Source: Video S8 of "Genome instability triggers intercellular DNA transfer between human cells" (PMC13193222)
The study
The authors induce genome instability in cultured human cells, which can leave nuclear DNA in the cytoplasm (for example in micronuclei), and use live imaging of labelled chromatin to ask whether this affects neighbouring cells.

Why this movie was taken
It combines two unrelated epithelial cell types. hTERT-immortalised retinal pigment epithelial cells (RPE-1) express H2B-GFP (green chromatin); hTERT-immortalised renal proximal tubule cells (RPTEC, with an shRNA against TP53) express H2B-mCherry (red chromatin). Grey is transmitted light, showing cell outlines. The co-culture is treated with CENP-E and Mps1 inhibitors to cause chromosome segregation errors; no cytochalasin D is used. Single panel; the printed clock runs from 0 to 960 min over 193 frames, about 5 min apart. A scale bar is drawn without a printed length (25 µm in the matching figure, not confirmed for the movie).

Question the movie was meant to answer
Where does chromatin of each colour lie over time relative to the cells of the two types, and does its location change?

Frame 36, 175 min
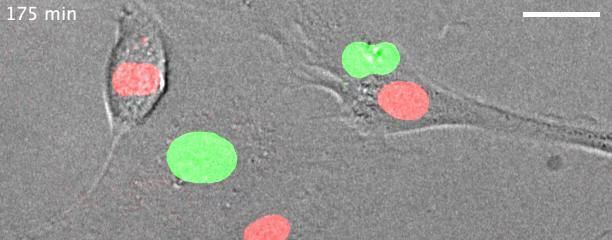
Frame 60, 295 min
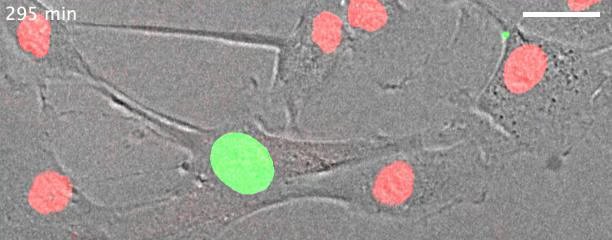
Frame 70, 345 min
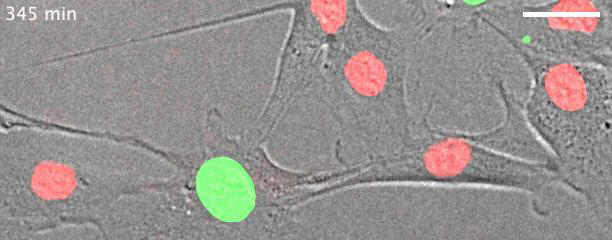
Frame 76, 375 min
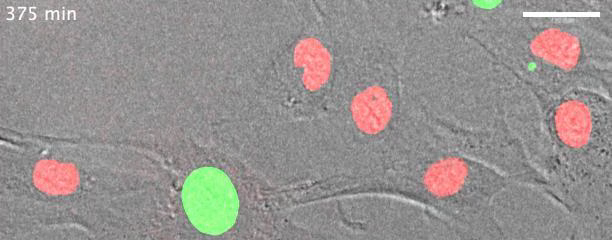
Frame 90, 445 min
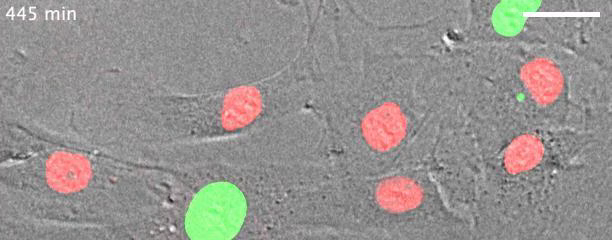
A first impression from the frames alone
The H2B-GFP body changes its RPTEC partner after lying on or beside a thin strand. Seen: the body sits beside the granular RPTEC for hours. From about 260 min it lies on or beside a narrow strand leading from the RPE-1 side, and it lags behind as the granular RPTEC leaves. From 375 min it follows a different RPTEC. Inference: the body may have been held by an RPE-1 extension throughout the first phase and then passed to the second RPTEC. It may also have been surface cargo captured late, or it may always have been in the thin margin of the second cell. If the first reading holds, the first RPTEC was never the recipient, and a thin process delivered chromatin to an unrelated cell type over a few tens of minutes.

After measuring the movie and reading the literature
DNA body leaves a strand for a different cell
In one event in one movie, a small green DNA body that had kept close to one red kidney cell lay on a thin strand leading towards a green cell, moved off it, and ended up beside and then over the nucleus of a second red kidney cell; the authors picture this transfer but do not mention the first cell, and which cell held the body was not tested.

The tests that would show which cell held the body (a membrane label for each cell type, z-sections, surface quenching) cannot be run on this movie. What follows is one event, 1 of 1, in one field.

The observation holds. The body can be followed in every frame to 890 min. From about 195 to 325 min it stays about 12-18 um from the nucleus of the granular RPTEC, while a second RPTEC comes in from about 62 um. The second nucleus becomes the nearer at 340-345 min and is 6 um away by 485 min. Movement agrees late: the body moves with the granular cell at 255-300 min and clearly with the second cell only after about 375-425 min.

The strand is visible. From 275 to 335 min the body lies within 2 um of a traced ridge that ends just below the two-lobed RPE-1 nucleus and joins the granular cell's edge. From 340 min it is about 4 um off, on the second cell's side, with the ridge still there. The trace used hand-set end points and has no shifted-point control.

The best reading, at about even odds, is that the body was RPE-1 chromatin in an RPE-1 process attached to the granular cell, and that the second RPTEC received it. Several measurements go against it. At 175-255 min the body moves with the granular RPTEC better than with the RPE-1 nucleus (0.54 against 0.81), and just after leaving the strand it still moves with the granular cell. At the start it is about 80-90 um from both visible RPE-1 nuclei. Cargo in the granular cell's margin, or stuck to cell surfaces, remains possible.

No other movie of the four opened shows a change between two recipient-type cells. Video S5 shows something related: a green body nears a red cell (13 um), backs off (25 um), merges with a green nucleus in projection, re-emerges on a strand, and then stays with a red cell. In these two movies, then, an early approach did not by itself mean lasting company.

The source paper already presents this event. Fig. 1G shows the body beside the granular RPTEC, at the strand and then on the second RPTEC. It does not comment on the first companion. By my frame matching the figure's 210 min covers about 350 min on the movie clock. Four searches found no similar change of companion for nuclear DNA. What is left as new is small: the first companion in this event was not the last.

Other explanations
(1) The body was first in the granular RPTEC's margin and passed from A to B (about 20%). For: it keeps to A's trailing end and moves with A (0.54, 0.38) better than with the RPE-1 nucleus. Against: at 0-90 min it does not track A's nucleus (40-65 um, correlation -0.43), and it lies on the strand or corner, outside A's granular cytoplasm.
(2) Surface or extracellular cargo, or a shed fragment, captured late by B or riding on B to the end (about 20%). For: far from any visible green nucleus at 0 min; flattened images cannot tell inside from outside, or over from under B's nucleus. Against: only indirect, a green body on a labelled nanotube in another movie; co-motion with B (0.46) fits either.
(3) Always in B's thin lamella (about 10%). For: on B's side from 340 min; B's lamella cannot be outlined earlier. Against: B's nucleus was 62 um away at 255 min, and the ratio was 1.28 for B against 0.38 for A.
(4) Tracking, drift or splice artefact: not supported (no gaps, no repeated frames).

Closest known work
Nearest: PMC13193222 (opened), the source paper: same event, reported as nanotube-type transfer from RPE-1 to RPTEC. Left as new: only that, in this one event, the red cell the body kept beside first is not the one it ends with. PMC9143920 (opened): review; DAPI-stained cargo in tubes between laryngeal carcinoma cells; no live hand-off in the passages read. PMC7502055 (opened): fates of micronuclei in HeLa H2B-GFP by live imaging; extrusion rare or never; no transfer in the passages read. PMC9968706 (search abstract only): similar fates with other agents. PMC4476149 (abstract only): lipid droplets in nanotubes. Four searches found no report of nuclear DNA changing companion before uptake; the search was limited.

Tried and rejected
Measurements against my reading: at frames 36-52 the body moves with A (0.54) better than with the two-lobed RPE-1 nucleus (0.81); at 1-36 it follows neither (ratios 1.27-1.47; correlations at 1-20 of -0.43 and -0.57); at 68-76, after leaving the strand, it still moves with A (0.50) rather than B (1.01); at 76-86 correlation favours A (0.90 against 0.78); at 130-160 its tie to B is weaker (0.84). At 52-61 correlation favours B (0.64 against 0.17) while the ratio favours A, from 6-7 steps only. Nuclei are poor stand-ins for thin margins, so none of these identifies the holder. Strand tracing used hand-set end points and had no shifted-point control. Brightness gives no entry signal because the green display is saturated or scaled. The bar reading in a check for S5 was wrong and was corrected in a check. The first body track lost frames 37-44 and was redone at a lower threshold.

